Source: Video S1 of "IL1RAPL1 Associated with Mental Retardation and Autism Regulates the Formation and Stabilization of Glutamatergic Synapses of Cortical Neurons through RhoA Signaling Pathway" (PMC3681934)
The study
The authors use cultured mouse cortical neurons to ask how IL1RAPL1, a membrane protein linked to mental retardation and autism, acts in synapse formation, and whether it affects delivery of AMPA-type glutamate receptor subunits to the cell surface.

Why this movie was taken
It is an example of the live imaging assay for surface delivery of the subunit GluA1. Neurons from embryonic day 16 mice were transfected at 12 days in vitro with GluA1 tagged with pHluorin, a pH-sensitive GFP (shown in grey). The tag is dark in acidic compartments such as Golgi and endosomes, weak in the endoplasmic reticulum, and bright when exposed to the outside medium. Imaging was by TIRF microscopy at 14-16 days in vitro, at room temperature. Receptors already on the surface were typically photobleached for over 1 min before recording. Single panel, one frame per second for about 5 min, with a clock in seconds. Scale bar 20 µm. The caption does not say whether this neuron also received IL1RAPL1.

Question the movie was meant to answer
Can surface delivery of tagged GluA1 be seen in a living neuron, and if so, where, how often and how does each signal change over time?

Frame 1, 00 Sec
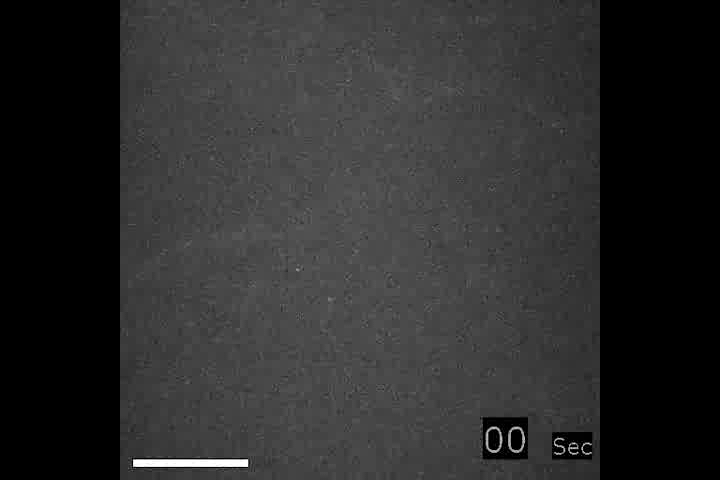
The neuron is a cultured cortical cell, about two weeks in vitro, making GluA1, a subunit of the AMPA receptors that carry most fast excitatory transmission. From other work, GluA1 is assembled in the endoplasmic reticulum, passes through the Golgi, and reaches the plasma membrane when secretory vesicles or recycling endosomes fuse with it, in the soma, dendritic shafts or near spines. Receptors then diffuse laterally, are trapped at synapses, or are taken back by endocytosis. The pHluorin tag faces the vesicle lumen, where acid quenches it; once a fusion pore opens, neutral medium should light it within the one-second frame interval. TIRF limits the view to membrane near the coverslip, so deliveries higher on the cell are missed.

At time zero the membrane shows very little fluorescent GluA1: a faint band about 20 µm long, probably a neuronal process holding residual surface or endoplasmic-reticulum GluA1, barely rises above the diffuse background, and only one or two faint points, near the middle of the field, rise above the noise. That fits a surface pool bleached beforehand and an internal pool still quenched, although weak expression would look similar. Those points could be residual surface clusters or receptors just delivered; one frame cannot say. New, abrupt spots would be the candidates for delivery, and their decay would hint at whether receptors disperse, are internalised or stay clustered.

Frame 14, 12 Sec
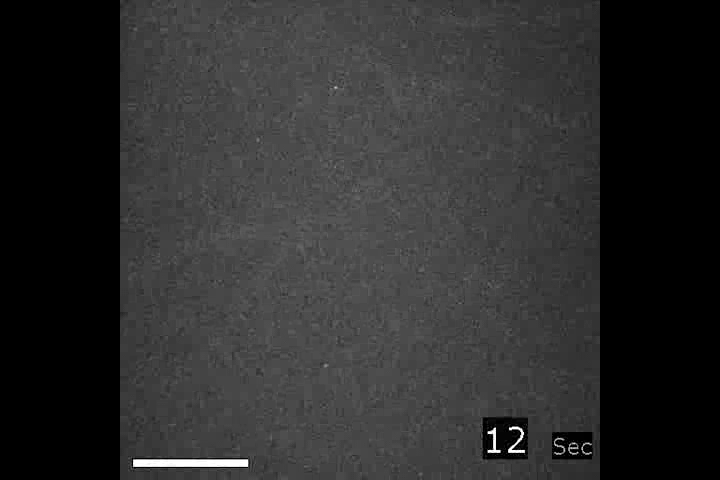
The neuron now appears to be delivering GluA1 to its surface in small, separate events. A punctum lights up in the lower part of the field by 10 s, where nothing stood out at 8 s, and it stays in place but is dimmer at 12 s. By then a second has appeared nearly 50 µm away, and a fainter one near the middle of the field was seen at 3 s, dimmer at 5 s and gone by 8 s. Sudden onset at a fixed spot fits a vesicle or endosome fusing and its lumen turning neutral, better than a carrier gliding into the TIRF layer.

The fading within seconds probably reflects receptors diffusing away, with some bleaching; internalisation and re-acidification usually take longer, but a pore that closes again is possible. The points seen at time zero were transient too, gone by 3 s, so stable residual clusters now look unlikely. Both new puncta lie away from the faint band, and no outline of the cell is visible around them, so soma and shaft sites cannot be told apart.

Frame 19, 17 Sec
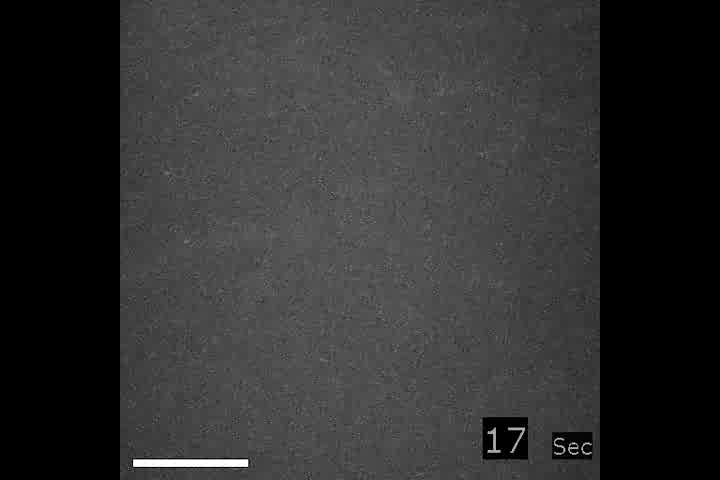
The neuron's two recent GluA1 deposits no longer stand out, and only one weak new signal is left at 17 s. The lower punctum stays in place from 10 to 13 s and is gone at 14 s; the upper one is visible from 11 to 13 s and has at most a trace left at 14 s. If these were fusion events, each probably released a small batch of receptors. Simple dispersal should leave a dimming, spreading patch, but the lower one loses about a quarter of its peak over 3 s and then the rest within a second, and no halo shows. Pore reclosure, bleaching of the last few tags or movement out of the TIRF layer therefore remain possible.

Two sites nearly 50 µm apart should not be coordinated to the second, so their near-simultaneous loss is probably chance; the background is not dimmer at 14 s, so display does not explain it.

A weak point at 15 s, far from both sites, is gone by 16 s. Another lights at 17 s beside the faint band and is only a candidate until seen again. Neither earlier site shows a lasting cluster, so synaptic capture there has no support.

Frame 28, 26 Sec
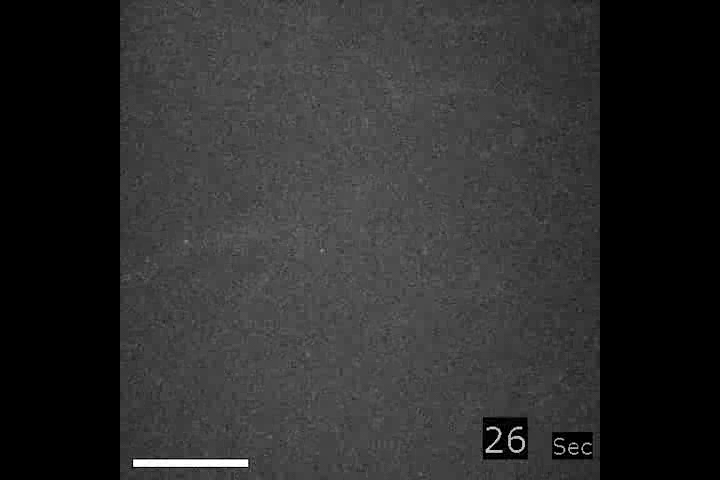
The neuron resumes delivering GluA1, and its deposits now differ in how long they last. One punctum appears by 19 s, is still bright at 20 s, fades in place at 21 s and is gone by 23 s. This repeats the earlier brief events and again fits fusion followed by receptor dispersal, though pore reclosure is not excluded.

A second site, more than 50 µm away and beside the faint band, holds its signal in one position from 17 to 26 s, with no steady decline. Here receptors may be slowed or trapped, perhaps at a synapse, or may stay in a fused compartment whose pore remains open; repeated small deliveries could look similar. No synaptic marker is shown to decide.

A new punctum near the middle at 26 s was absent at 25 s, so it is only a candidate delivery. Several weaker points seen in a single frame are not counted.

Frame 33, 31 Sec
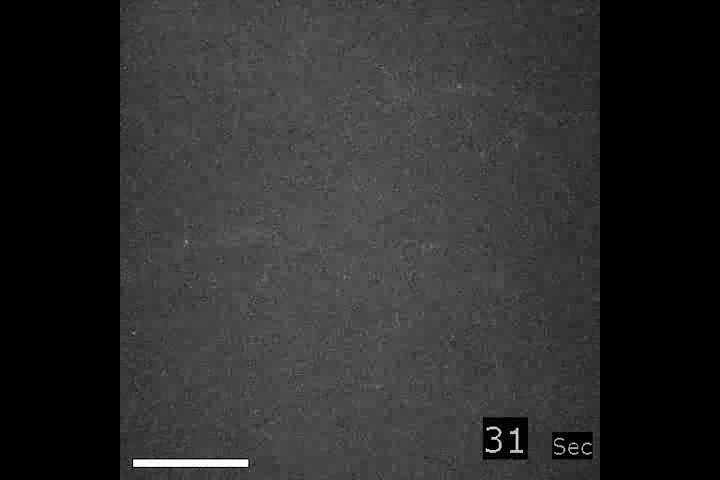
The neuron keeps delivering GluA1 in scattered, short events, now with several sites active within seconds. The middle candidate from 26 s is still there at 27 s and gone by 28 s, so it now counts as a brief delivery. About 6 µm away, another site appears weakly at 29 s, becomes the strongest punctum at 30 s and drops to about a quarter of that at 31 s. Its rise across two frames could mean a pore opened late in the first exposure, a carrier moved into the TIRF layer, or a second vesicle fused; the background is dimmer at 30 s, so display does not create the peak. The steep fall again fits dispersal or pore reclosure, with a little receptor left in place.

The long-lived site has now held its position for about 14 s, which makes retained receptors, or a fused compartment that stays open, more plausible than simple free dispersal. A second site, about 16 µm from the 30 s punctum, persists from 29 to 31 s and may be similar. A new punctum at 31 s, far from both, is only a candidate.

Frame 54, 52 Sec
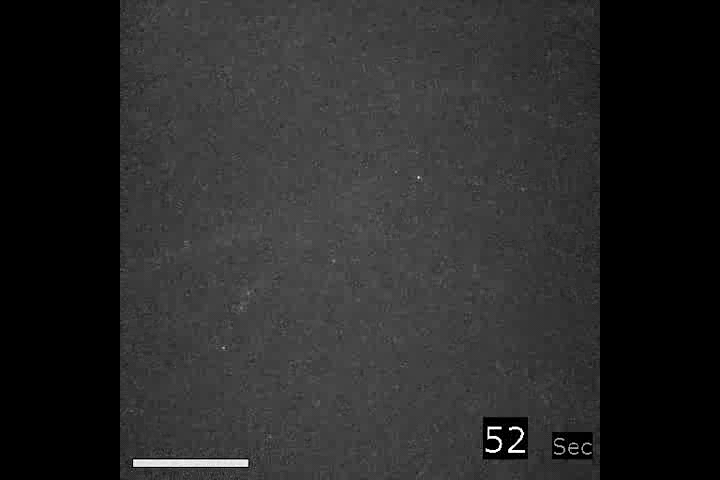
The neuron continues to deliver GluA1 at scattered sites, and the split between brief and lasting deposits is now clearer. One of the two persistent sites, lit since 17 s, still holds its exact position at 52 s, often faintly. About 35 s in one place argues for receptors that are anchored or confined, perhaps at a synapse, or for a fused compartment still open; repeated small deliveries could also maintain it. The other persistent site has faded by 35 s, as has the candidate seen at 31 s.

A central site, lit from 33 to 41 s, keeps a nearly level signal and is lost by 43 s; such a plateau suggests held receptors or an open compartment more than slow dispersal. The strongest deposit of the interval lights at 42 s in the lower part of the field, drops sharply after 2 s, and persists in place at less than half strength to 48 s, as if most receptors left and a few stayed. A strong punctum at 49 s was absent at 45 s and is gone by 52 s, resembling the brief events. The bright one at 52 s is a new candidate. A faint patch about 3 µm long, beginning by 49 s, might be receptors on a process, but it is close to noise.

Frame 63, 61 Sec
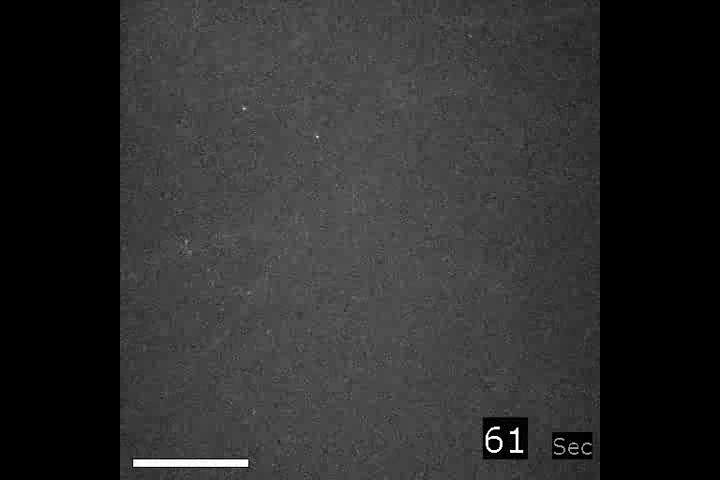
The neuron keeps delivering GluA1 at scattered sites, and some deposits now last for intermediate times. The candidate from 52 s remains at 53 s and is gone by 55 s, another brief event. A second site, strong from 53 to 55 s, falls by nearly half at 56 s, holds that lower level to 60 s and vanishes by 61 s. A third, about 15 µm away, appears at 56 s and is still about as bright at 61 s. These lifetimes suggest a continuum more than the clear brief/lasting split in my last note. The stepwise loss at one site and the level signal at the other are unlike smooth dispersal; a few tags bleaching or escaping one after another, or fusion pores staying open for different times, would fit better.

The faint 3 µm patch does not persist as a streak, so receptor spread along a process loses support, but a weak point at one end stays fixed to 61 s, consistent with retained receptors. The bright punctum at 61 s is a new candidate.

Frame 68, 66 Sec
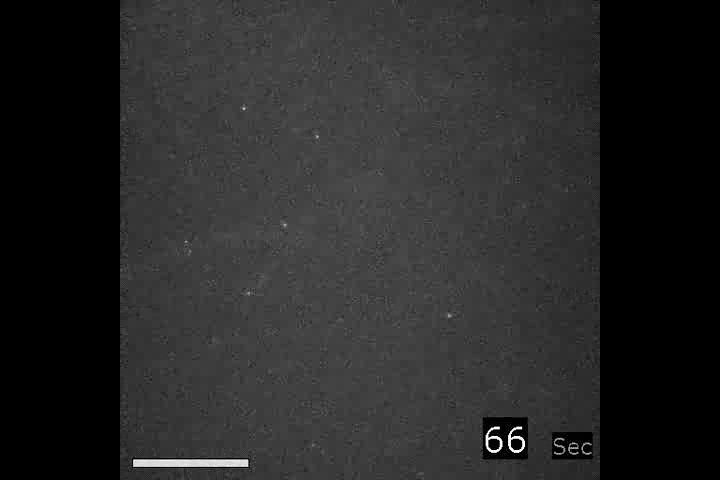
The neuron is now holding GluA1 at several sites while still delivering more. Two puncta about 13 µm apart, both bright at 61 s, stay in place through 66 s, so the candidate at 61 s has outlasted the briefest events. One weakens at 62 s and recovers by 63 s, which simple dispersal or bleaching would not produce; a second small delivery could explain it, but one dim frame may be noise.

A third site, barely visible at 61 s, is clearer at 65 and 66 s without moving. Further GluA1 may be reaching the same patch of membrane, either by another fusion or by capture of diffusing receptors, though changing background noise could contribute.

Two new candidates lie about 32 µm apart. One is faint at 65 s and strong at 66 s, perhaps a pore opening late in an exposure; the other appears only at 66 s. The display also changes at 66 s, so their brightness is uncertain.

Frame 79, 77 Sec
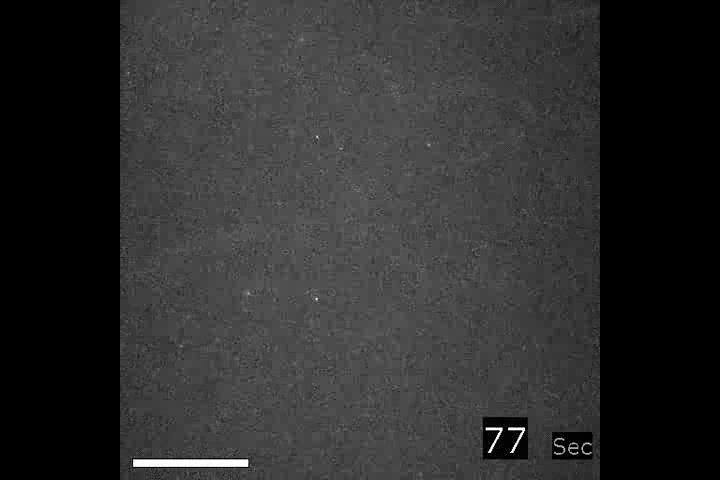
The neuron keeps delivering GluA1 in scattered events while retaining it at one site and losing it at another. One of the 13 µm pair holds its position and a nearly constant brightness in every frame from 61 to 77 s. At least 16 s in one place fits anchored or confined receptors or a fused compartment still open; repeated delivery there remains possible. Its partner lasts through 68 s but is gone by 70 s without a preceding fade, so nearby deposits clear at different times. The site beside the faint band, lit on and off since 17 s, is last seen at 69 s after about 50 s. Both candidates from 66 s are gone by 68 s, as brief events would be.

New puncta appear at 68, 73 and 75 s, each lost two seconds later. A stronger one, absent at 73 s, is bright at 75 and 77 s, about 28 µm from the long-lived site, and is the clearest new delivery.

A site bright at 66 s is faint at 68 s, not seen at 70–75 s, and returns in place at 77 s. A second fusion at a favoured spot could explain this, as could recapture or a signal near the detection limit.

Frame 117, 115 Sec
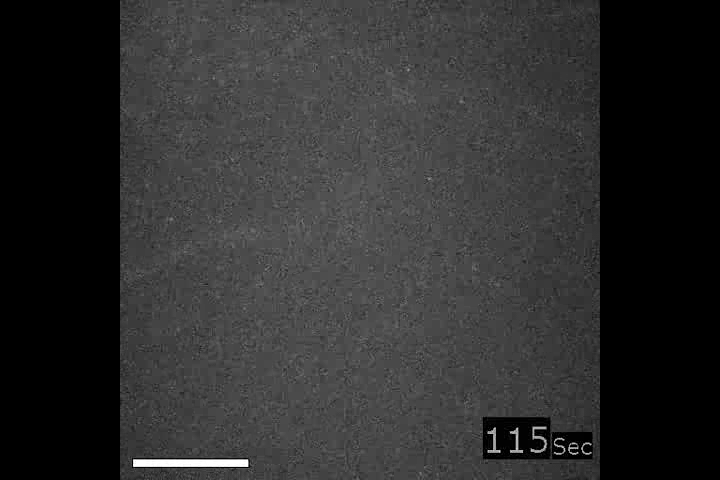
The neuron still delivers GluA1 at scattered sites, but strong deposits become scarcer after 90 s. The bright punctum of 75-77 s and the long-lived site about 28 µm from it are both gone by 83 s, so even the lasting deposit was eventually cleared. It kept its brightness until it vanished at 82 s, which fits escape from confinement, pore closure or bleaching of the last few tags better than gradual dispersal.

Another site, about 5 µm from that long-lived one, keeps its position at 77, 83 and 90 s and is lost by 96 s. At least three sites new at 83 s, far apart, are likewise found in place at 90 s. The brightest of them holds level from 82 to 92 s, then falls to a weak remnant within a second. That points to local confinement or a compartment that stays open.

One fairly strong punctum at 96 s is gone by 102 s, when almost nothing stands out. Later deposits, at 107-111 s, last only two or three seconds, and the points at 115 s are candidates. The background stays steady over this period, so the decline is probably biological: fusion may have slowed, each event may carry less receptor, or the receptor is held for less time.

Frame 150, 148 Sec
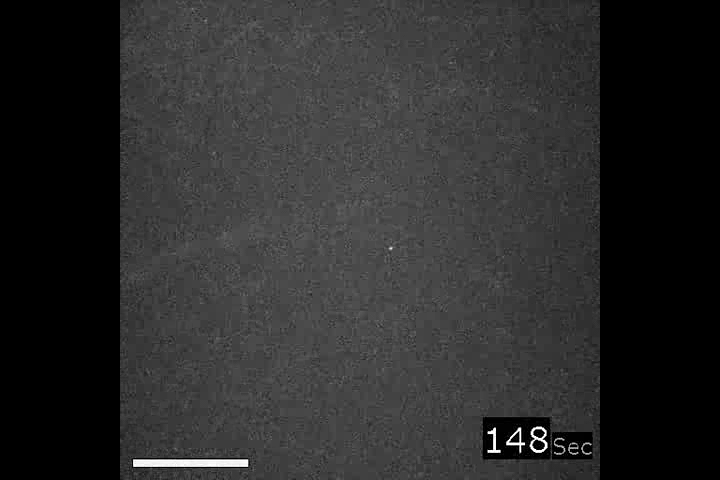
The neuron goes through a quiet stretch with few lasting GluA1 deposits, though strong brief ones still occur. No site is held for long, and most points are weak or last one to three seconds. At 135 s a bright punctum lights up and stays in place at 136 s before vanishing, and a weaker two-second deposit follows at 141-142 s. At 147 s another compact punctum switches on near the middle of the field and is brighter at 148 s, where nothing was visible at 143 s. Sudden onset at fixed, widely separated spots fits vesicle or endosome fusion; two frames make the 135 s and 147 s signals probable deliveries.

The capacity to deliver a large batch of receptor therefore persists, and the lull is mostly a shortage of retained deposits and a lower rate of strong ones, which may reflect the chance timing of rare fusions more than a shutdown. The background is steady, so hidden events through display dimming are unlikely.

The faint band, about 20 µm long, keeps its place, and fainter lines elsewhere do too. They are probably processes of the neuron holding residual surface or endoplasmic-reticulum GluA1.

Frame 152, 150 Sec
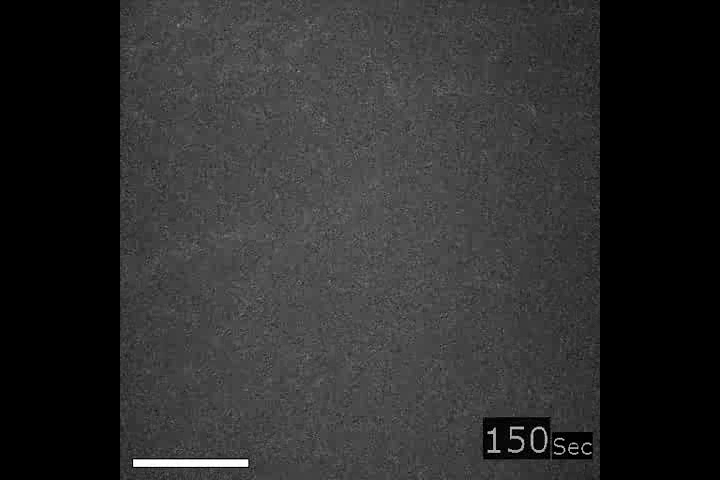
The neuron does not hold the GluA1 seen at 148 s. The strong punctum, lit for two frames at 147 and 148 s, has fallen to about a quarter or less at 149 s and is gone at 150 s, with no clear halo around it. The background does not dim, so display does not explain the loss. A small batch of receptors diffusing freely after full fusion could thin into the background within about a second. A carrier that briefly entered and left the TIRF layer is also possible, while pore closure would also need unusually fast re-acidification. Its presence in two successive frames makes a camera artefact unlikely, so it still counts as a probable delivery.

A weak point more than 50 µm away appears in the same place at 149 and 150 s, but is close to noise. Otherwise the quiet stretch continues, with no clear capture of receptors anywhere.

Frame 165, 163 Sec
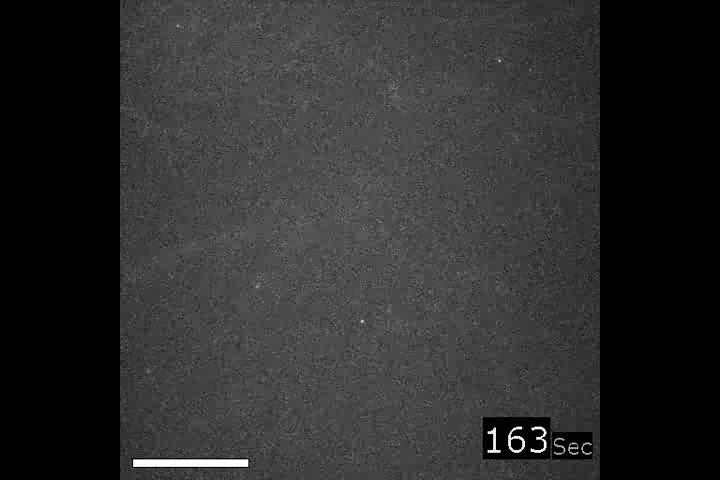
The neuron's GluA1 delivery picks up again, and one patch of membrane now retains receptor. A site near the edge of the field, already faintly present at 149-150 s, is visible in place at 154, 157, 159, 161 and 163 s. This weakens my last note's view that no receptors were being held. Anchoring or confinement, or a fused compartment that stays open, could explain it; repeated small deliveries cannot be excluded.

Elsewhere, deposits still clear quickly. A punctum bright at 154 s is gone by 157 s, and another appears at 161 s and is lost by 163 s. A third, new at 159 s, dims without moving through 163 s, as expected if receptors disperse slowly or bleach.

Two compact puncta about 50 µm apart are bright at 163 s. One appears only then and is a candidate. The other, at most a trace at 161 s, is clear at 162 s and nearly doubles by 163 s, so it is a probable delivery, perhaps from a pore opening late in an exposure or a second fusion. The background is steady between these frames, so the rise is not a display effect. The faint band persists, modestly supporting a neuronal process.

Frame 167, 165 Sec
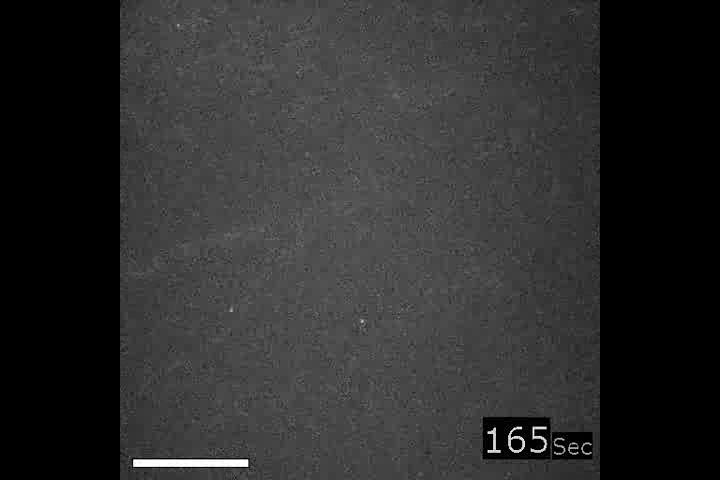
The neuron clears one of its two GluA1 deposits from 163 s almost at once but keeps the other for longer. The upper one is gone by 164 s and does not return at 165 s, so it remains a one-frame candidate: a small batch that dispersed, a passing carrier or a camera artefact. The lower one, first clear at 162 s, stays in place at 164 and 165 s and is a probable delivery. Its total signal is unchanged from 163 to 165 s once the dimmer display at 164 s is allowed for, and any broadening is within the limits of resolution and compression. Receptors are not yet leaving it measurably.

The retained site near the field edge, apparently the one first noted at 150 s, still holds its position, which adds modest support for anchored or confined receptors.

A new punctum at 164 s is lost by 165 s, while another appears at 165 s, more than 20 µm from the lower deposit. Both are only candidates, but their scatter still fits independent events.

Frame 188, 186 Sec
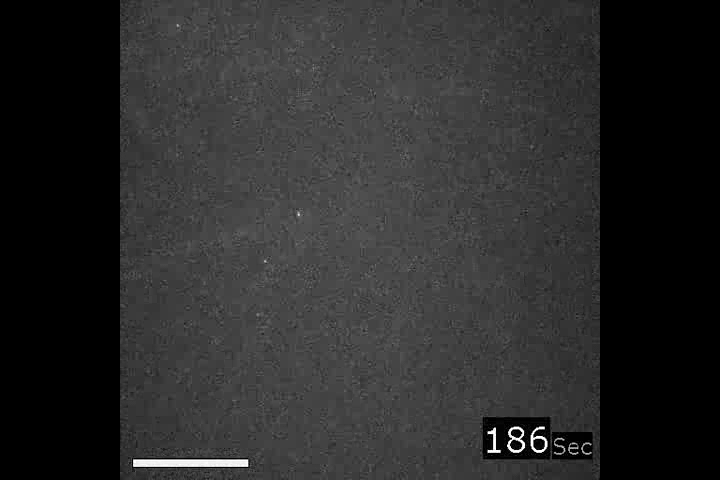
The neuron retains GluA1 at one site for tens of seconds, while other deposits clear within seconds. The site near the field edge keeps its position at every time sampled from 165 to 186 s, about 37 s since 149 s, approaching the roughly 50 s of the site beside the band earlier. Anchored or confined receptors, perhaps at a synapse, are plausible, but a fused compartment that stays open or repeated small deliveries could also sustain it.

The stronger deposit of 165 s vanishes at 166 s, relights weakly in the same place at 167 and 168 s, and is gone at 169 s. A pore that closes and reopens, a second small fusion or blinking of a few tags could do that. The other is gone by 166 s. A new deposit about 18 µm from the retained site appears at 167 s, stays bright to 172 s and is lost by 175 s, fitting delivery followed by dispersal or closure. Only weak points show from 175 to 183 s.

At 186 s two puncta absent at 183 s light up about 10 µm apart. They are only candidates, but the brighter one lies roughly in line with the faint band, so it may sit on the same process.

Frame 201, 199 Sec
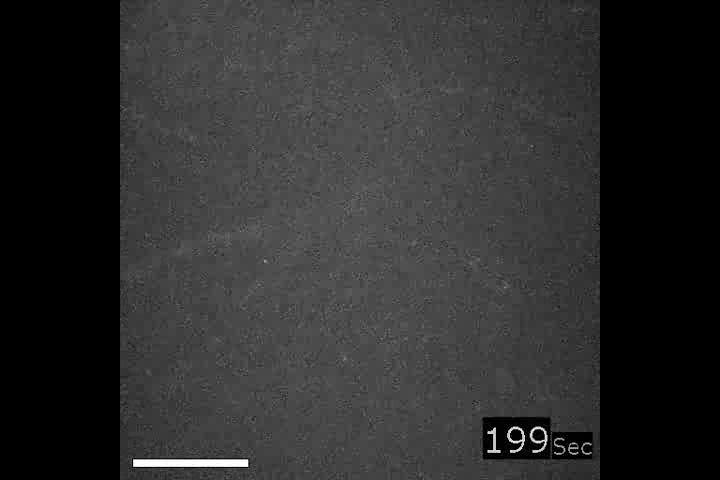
The neuron now keeps GluA1 at several sites for many seconds. Both candidates from 186 s stay in place through 197 s, so they now count as probable deliveries. After its first frame the brighter one holds a lower level to 190 s, dips at 191 s, rises by about half at 192 s and stays there to 198 s. A second delivery to the same patch, or a carrier moving closer to the coverslip, could produce such a step. It is gone at 199 s, while its weaker neighbour survives; overall display dimming therefore cannot explain the loss. Holding for about 12 s and then vanishing within a second is unlike gradual dispersal. Bleaching of the last few tags, sudden escape from a confined patch, or movement out of the TIRF layer would fit better. Pore closure is possible if re-acidification is fast.

The corner site, retained since 149 s, is still present at 193 s but lost by 195 s, also without fading first, so even this deposit of about 45 s does not last.

Elsewhere, two sites seen at 188 s hold until 193 s, and another is visible from 193 to 197 s. A faint elongated patch at 199 s is only a candidate.

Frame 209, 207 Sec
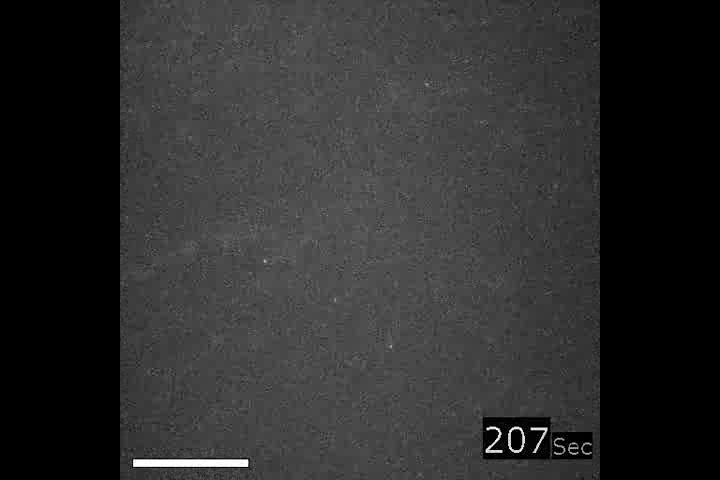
The neuron is delivering GluA1 at several sites while holding some of it in place, and at two sites the signal builds up before it clears. One punctum is faint at 200 s, strongest at 203 s and still in place at 207 s. Another, about 30 µm away, is weak at 202 s, grows to 204 s, stays bright at 206 s although the whole display dims then, and is gone at 207 s. A single fast fusion should peak within about a frame, so successive fusions, capture of diffusing receptors or a carrier moving closer to the coverslip fit better. The different time courses argue against one shared display change. The abrupt loss again looks unlike gradual dispersal.

A brief deposit at 203 s fades at 204 s and is gone by 206 s. The surviving neighbour, apparently the one first seen at 186 s, still holds its position, suggesting about 20 s of confinement. The elongated patch of 199 s is lost by 200 s, so it is not supported as a delivery. A weak new point at 206 s is clearer at 207 s, a candidate.

